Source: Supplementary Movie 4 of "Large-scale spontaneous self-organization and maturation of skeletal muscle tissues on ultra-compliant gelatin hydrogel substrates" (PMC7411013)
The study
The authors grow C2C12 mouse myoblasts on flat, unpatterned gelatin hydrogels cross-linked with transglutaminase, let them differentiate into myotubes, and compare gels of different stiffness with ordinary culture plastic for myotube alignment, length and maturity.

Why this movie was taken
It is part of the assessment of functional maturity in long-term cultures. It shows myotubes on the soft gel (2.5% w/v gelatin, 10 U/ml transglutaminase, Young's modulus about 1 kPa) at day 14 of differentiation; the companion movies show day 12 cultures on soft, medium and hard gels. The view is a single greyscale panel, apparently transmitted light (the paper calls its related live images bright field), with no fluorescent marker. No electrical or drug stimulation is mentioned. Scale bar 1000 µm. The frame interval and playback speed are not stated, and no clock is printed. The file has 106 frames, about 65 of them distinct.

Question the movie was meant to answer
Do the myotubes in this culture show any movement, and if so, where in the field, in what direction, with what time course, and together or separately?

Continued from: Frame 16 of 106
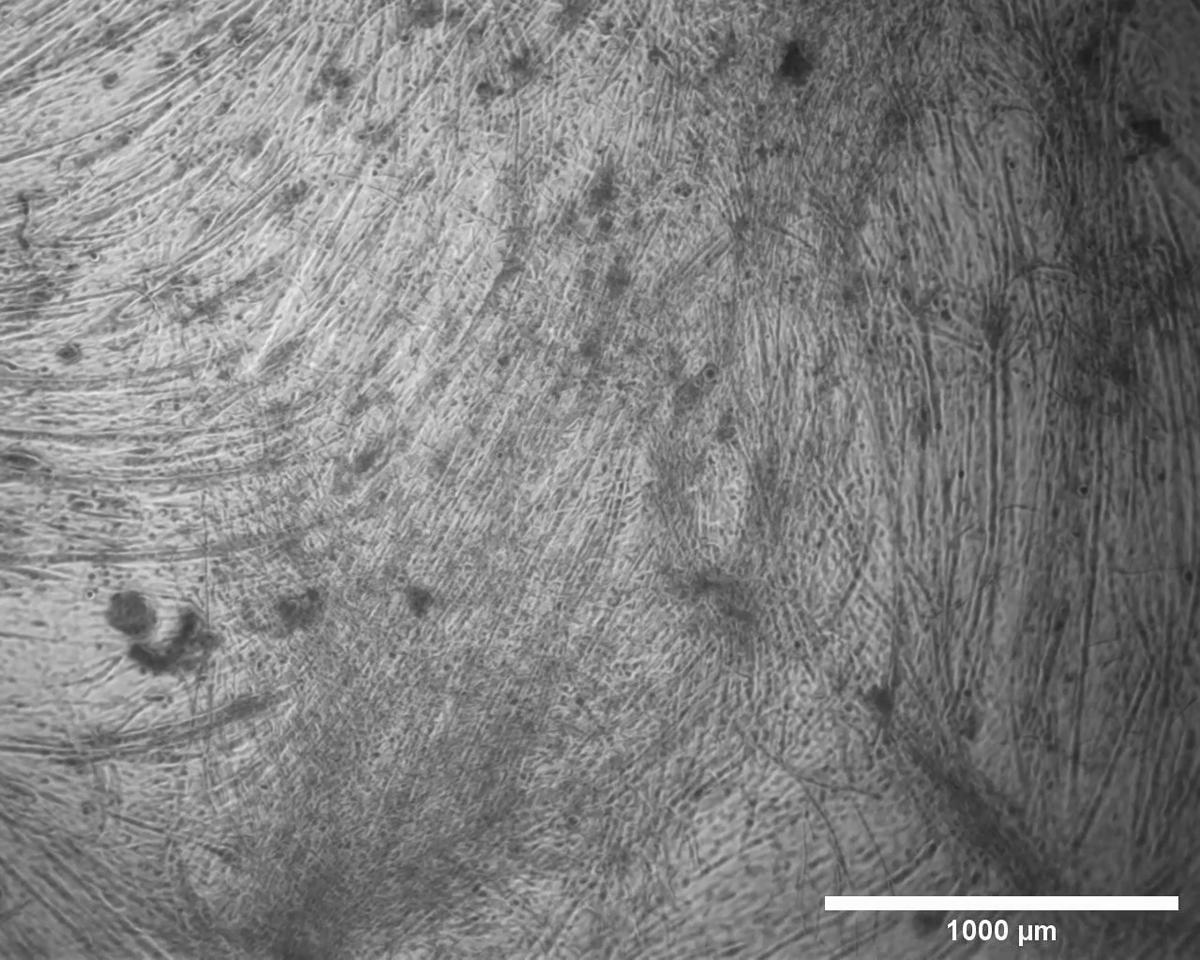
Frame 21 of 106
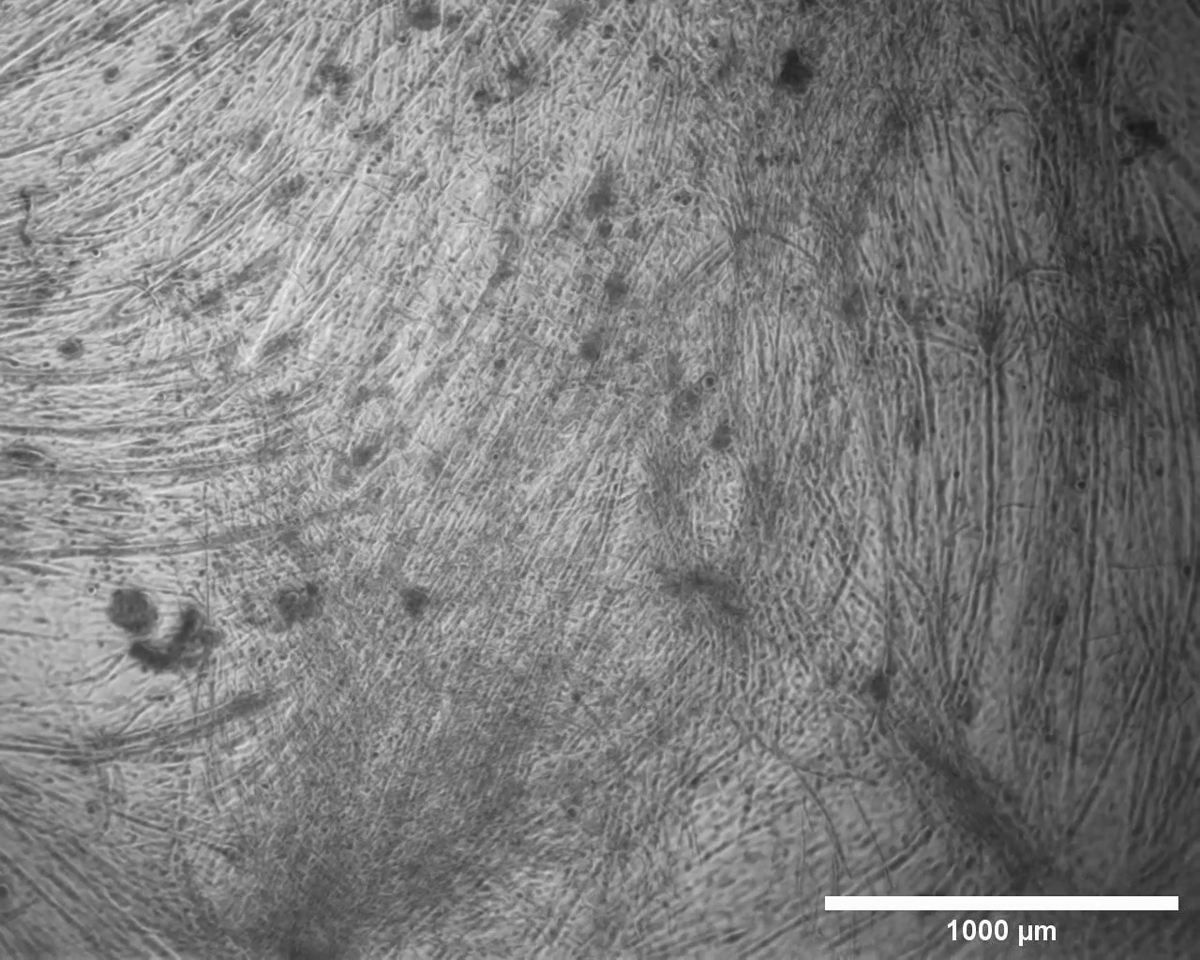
The sheet rests for its longest spell since the twitching began, then contracts a fourth time. From frame 16 to frame 19 the upper clumps creep up their last 5 µm in ever smaller steps, as expected if slow cross-bridge detachment or viscous recoil ends the third relaxation. In frame 20 the middle has begun to pull, with the knot at the end of the thick diagonal band up about 12 µm and the dark patch 8 µm toward the arc, while the sharply imaged arc is still at rest. By frame 21 the knot has risen about 37 µm, the clumps of the upper middle have dropped 20–27 µm, the patch has slid about 22 µm, and the arc's myotubes have moved about 15 µm away from the diagonal band.

The middle therefore leads and the arc follows. Excitation or force may spread from one to the other, or the arc may fire separately and slightly later. The directions match the earlier pulls, so the same connected tissue is probably being loaded each time. Successive pulls are more widely spaced, which fits irregular or slowing spontaneous firing. The knot's excursion is as large as before, so there is no sign of fatigue.

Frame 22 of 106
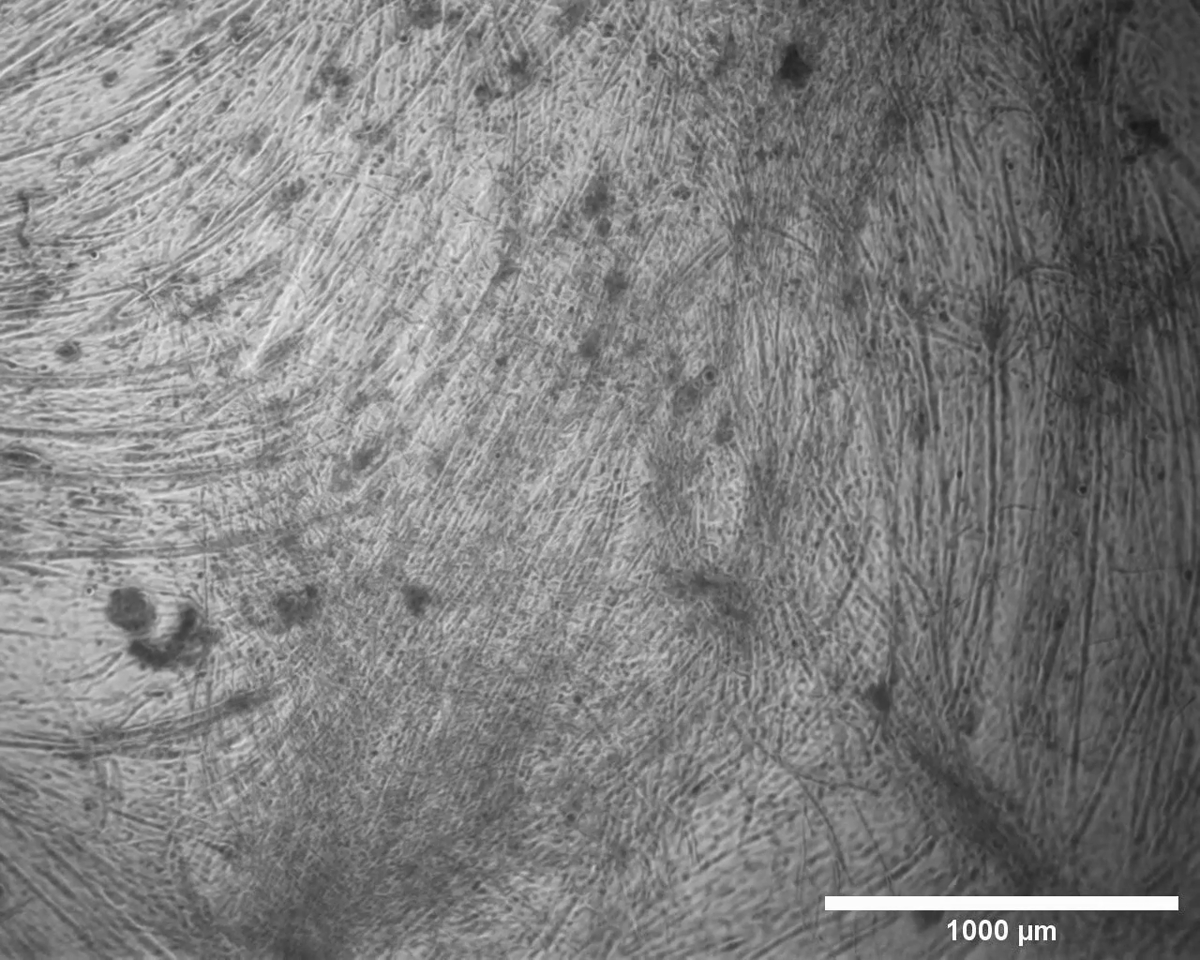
The sheet is relaxing from its fourth twitch, but recovery is uneven across it. The knot at the end of the thick diagonal band drops about 30 µm, most of what it gained. The small clumps of the upper middle rise up to 16 µm, those nearest the arc hardly at all, and the dark patch slides roughly 14 µm toward the straight domain, less of its pull than the knot has lost. Part of the straight domain moves outward by about 10 µm. The arc's myotubes give back 6–8 µm, but the large clumps beside them are still displaced by about 9 µm, slightly more than at the peak.

The tissue is therefore probably caught partway through release, as in the third cycle, with the arc side relaxing last just as it moved last. The knot's faster return could mean that myotubes pulling on it shed force earlier, or that the dense band is more strongly tethered and recoils harder; the movie cannot separate these. Calcium reuptake and cross-bridge detachment probably allow the release, with gel and neighbouring tissue supplying the recoil. The longer rest before this twitch has not led to a sustained contracture.

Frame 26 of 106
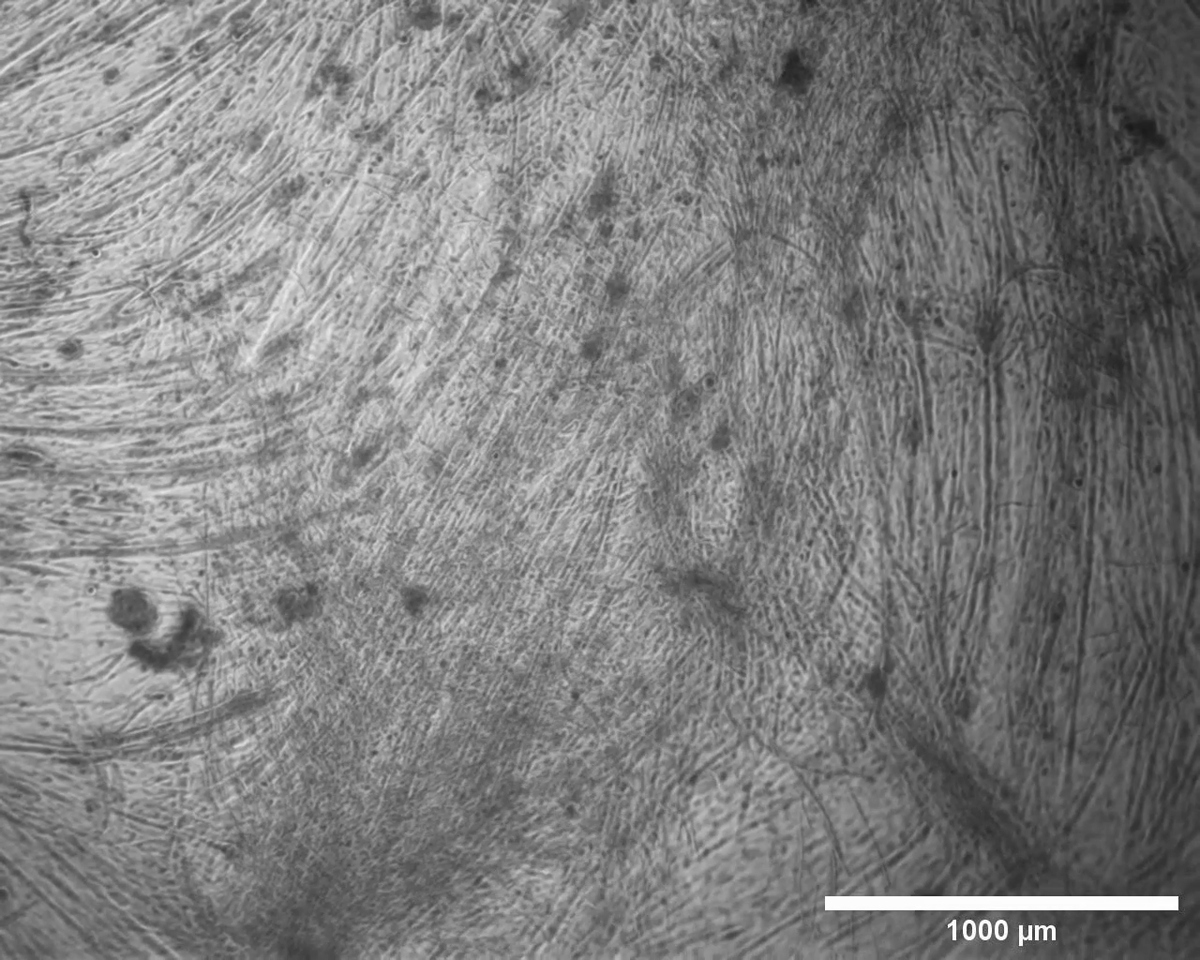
The sheet finishes its fourth relaxation, then contracts a fifth time. By frame 23 the dark patch in the crowded middle slides its last 6–8 µm toward the straight domain and the small clumps just above it rise about 9 µm. By frame 24 the arc has settled as well. Frame 22 therefore did catch the tissue mid-release.

The new pull builds over two frame steps. By frame 25 the patch has moved about 20 µm toward the arc, the knot at the end of the thick diagonal band has risen about 30 µm, the clumps above the patch have dropped up to 20 µm, and the arc's myotubes have moved 12–15 µm away from the diagonal band. In frame 26 the patch slides 6 µm more, the knot rises another 16 µm and the clumps keep dropping. Axial and sideways shortening thus grow together, perhaps because more myotubes join or because those already active fire again before relaxing.

This pull follows a shorter rest than the fourth, which weakens my suggestion of slowing and favours irregular spontaneous firing. The knot's excursion, about 47 µm, is the largest so far, so fatigue is not evident.

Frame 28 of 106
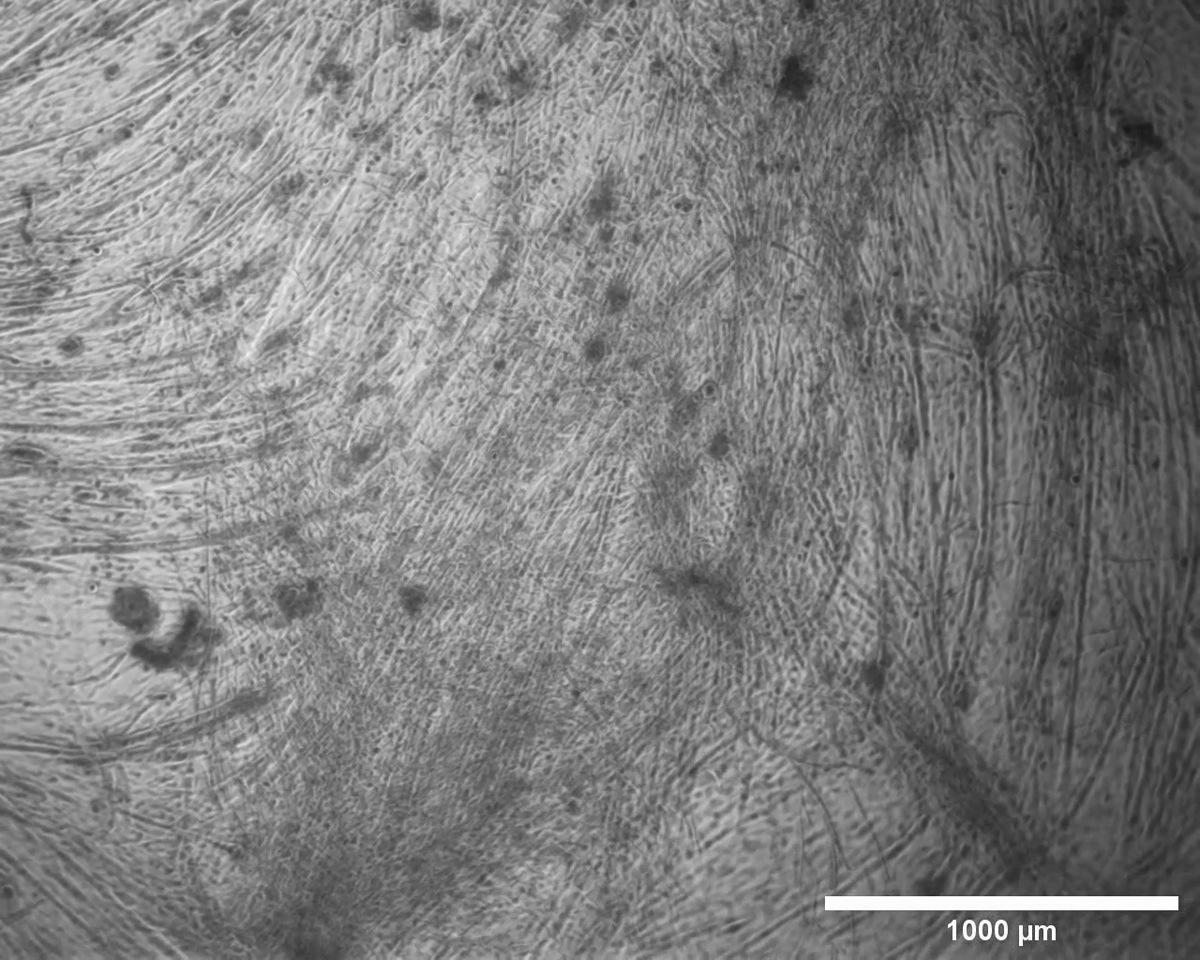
The sheet does not release its fifth pull but keeps shortening, making this contraction longer and stronger than the earlier ones. The clumps just above the dark patch drop about 14 µm by frame 27 and another 7 µm by frame 28, while the knot at the end of the thick diagonal band rises roughly 30 µm over the two steps. Part of the straight domain is drawn about 12 µm toward the crowded middle, and the dark patch slides another 7 µm toward the arc. The arc takes part: its myotubes move about 10 µm further from the diagonal band and the large clumps beside it 2–6 µm.

Force is therefore probably still rising after the initial fast pull, and across the whole field rather than along one axis. Probably further firing adds calcium before the first release has been cleared, giving summation, or more myotubes join in late; slow yielding of the gel under steady load could also contribute. This qualifies my earlier view that the myotubes do not build toward sustained contraction. Whether the tissue will recover fully from this larger shortening is not yet visible.

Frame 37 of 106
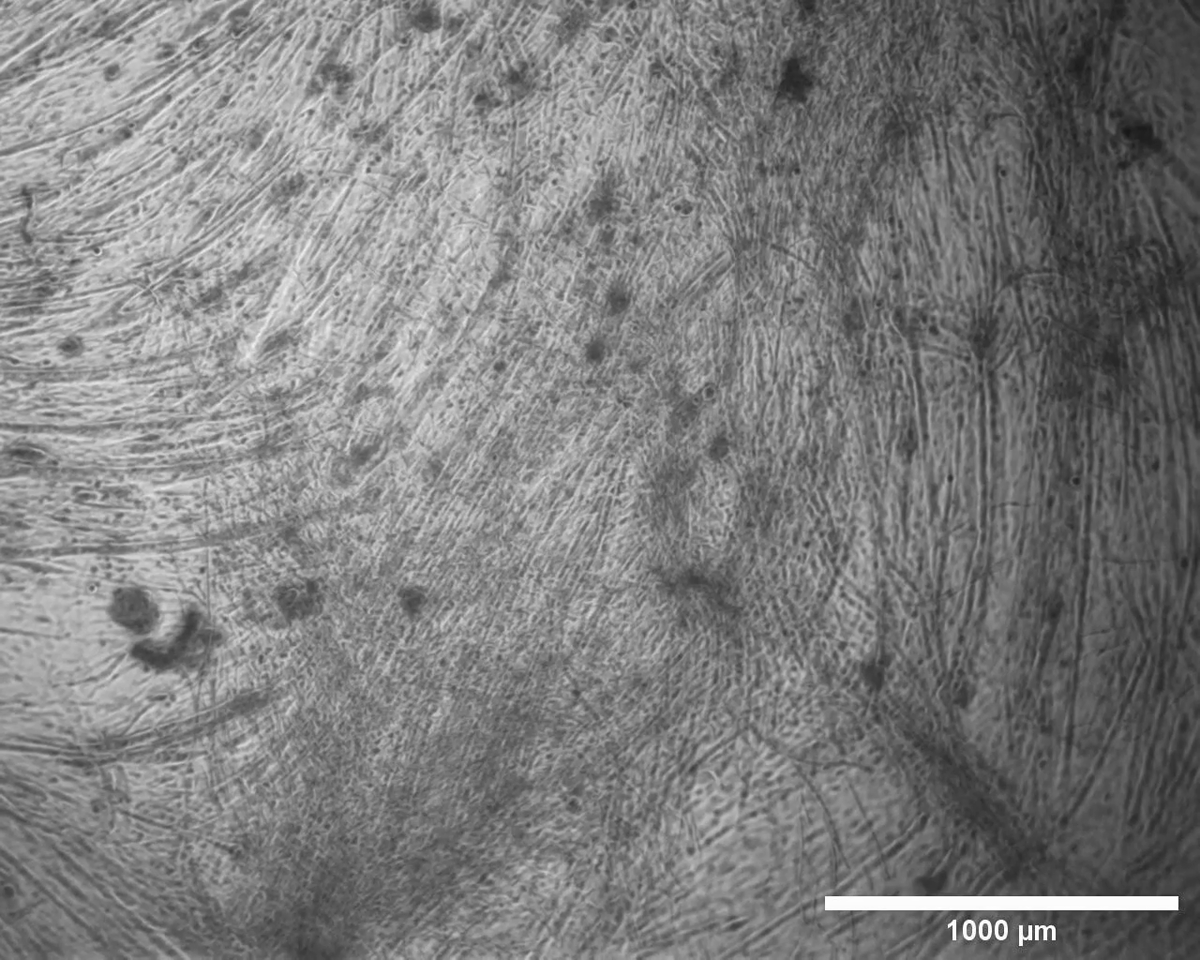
The sheet holds its fifth contraction instead of relaxing, but the hold ripples. From frame 28 to 37 the upper-middle clumps sink only about 5–10 µm more, mostly by frame 30, and the dark patch stays within a few micrometres of its pulled position. On this plateau the knot at the end of the thick diagonal band and the lower straight domain slip back by some 8–10 µm in frames 30, 33 and 36 and tighten again each time. The arc slackens by about 10 µm after frame 28 and then fluctuates; its smallest movements are uncertain because it blurs in many frames.

This looks like an unfused tetanus, correcting my early view that the myotubes avoid one. In motor units, each impulse in such a train adds a twitch-like response to the last (PMC5021327). Probably the myotubes fire faster than the sarcoplasmic reticulum can take calcium back up, so force never falls far but still flickers with each volley. A steady calcium leak alone would not readily produce the ripple, though it could add to the hold. Tissue that slipped on its attachments would also stay displaced; later recovery would argue against that. The hold's duration in seconds is unknown.

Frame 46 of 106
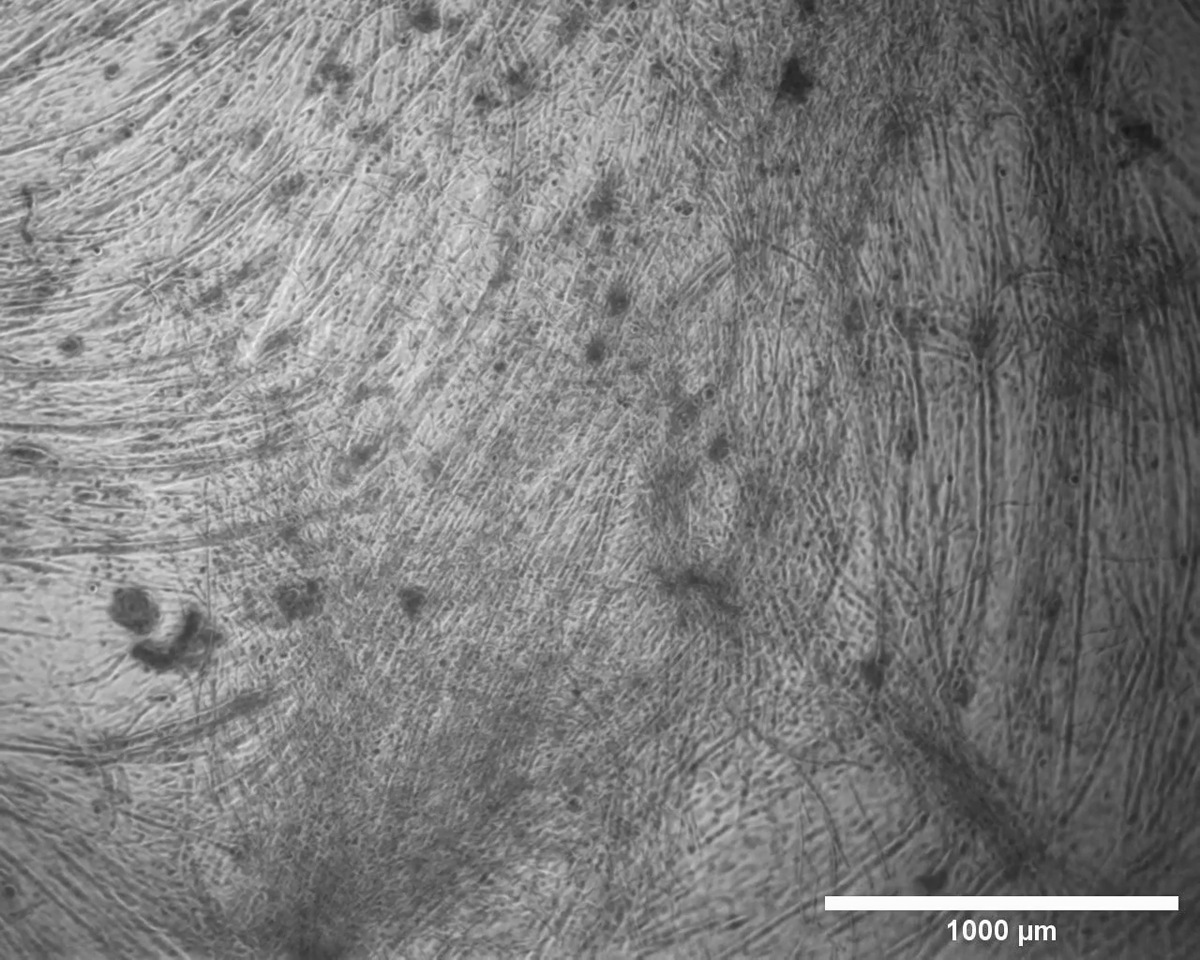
The sheet keeps holding its fifth contraction, and separate pulls still ride on the hold. By frame 40 it tightens as a whole: the clumps above the dark patch drop about 6 µm further, the knot at the end of the thick diagonal band rises about 5 µm, and the arc and its large clumps move 3–4 µm away from the diagonal band. The clumps above the patch have slackened by about 10 µm in frame 41, and the knot by some 14 µm in frame 42. The arc is slackest around frame 44. By frame 46 all have tightened again. The dark patch stays within about 4 µm throughout, and no region returns toward rest.

Myosin pull is therefore nearly balanced by elastic tension in the gel and neighbouring tissue, but not perfectly smooth. The ripple keeps an unfused tetanus, with firing too slow to fuse completely, as the likeliest explanation, and makes a constant calcium leak or passive slippage less likely as the whole cause. Distant regions tend to tighten together, which suggests shared or closely timed firing, although mechanical coupling could also spread each small pull. Lasting slippage cannot be excluded until the tissue recovers.

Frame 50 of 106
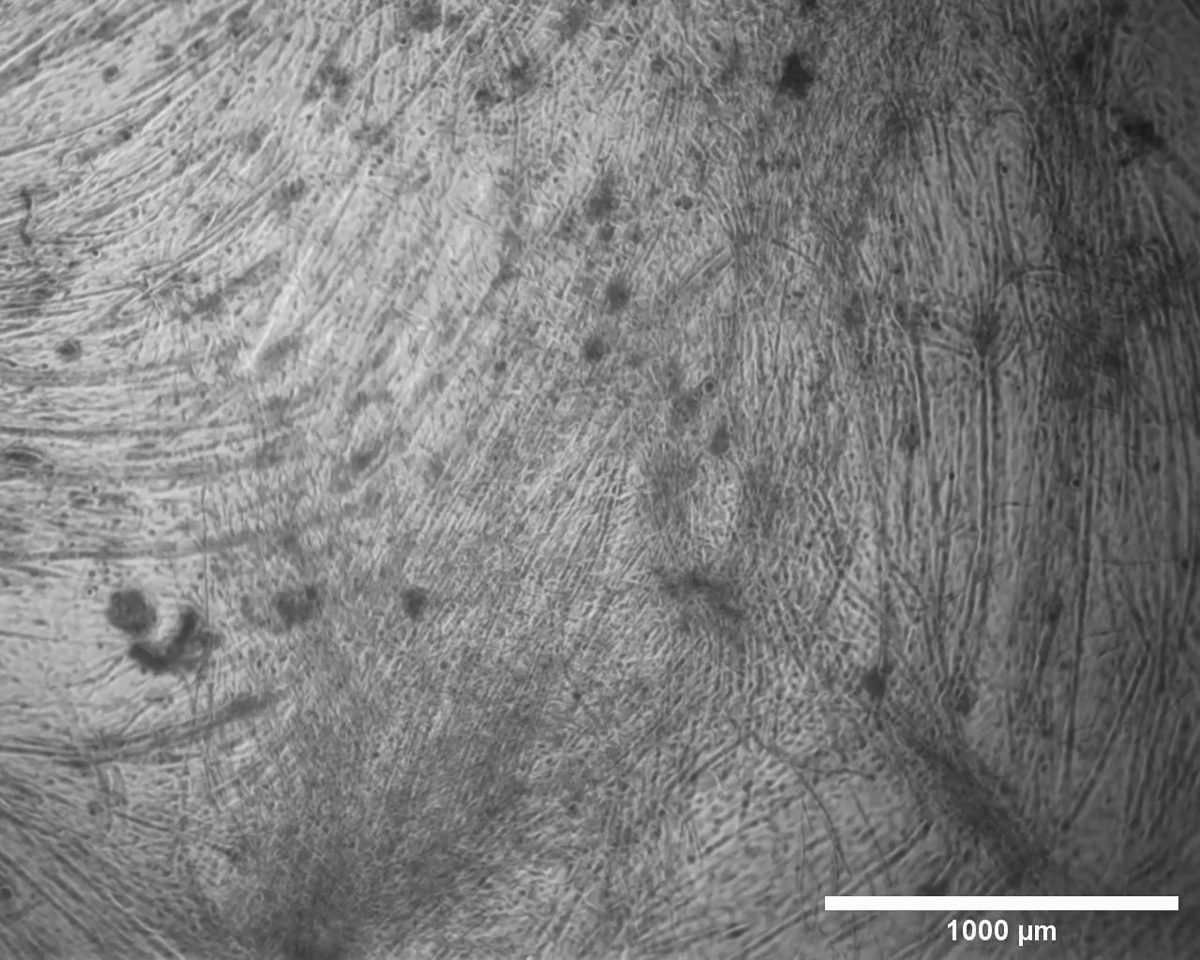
The sheet tightens once more, then starts to release. From frame 46 to 48 the upper-middle clumps drop another 7–10 µm and the knot at the end of the thick diagonal band rises about 5 µm, giving the deepest shortening of the hold. In frame 49 the knot drops about 40 µm and the clumps rise about 20 µm, so the crowded middle lengthens along the straight domain's axis. The release then stalls: in frame 50 the knot and clumps stay close to these positions. Under half of the knot's pull is undone, and the dark patch has returned only about 8 µm toward the straight domain.

The arc goes the other way at first, still moving about 5 µm further into its pull in frame 49, where it is sharp, and drops back by 15–25 µm only in frame 50. Its myotubes therefore let go after the middle, as in the earlier twitches, rather than simply following it.

Probably firing has paused, letting calcium reuptake outpace release and the stretched gel recoil. Partial return weakens slippage as the main explanation for the hold, but full recovery is not yet shown.

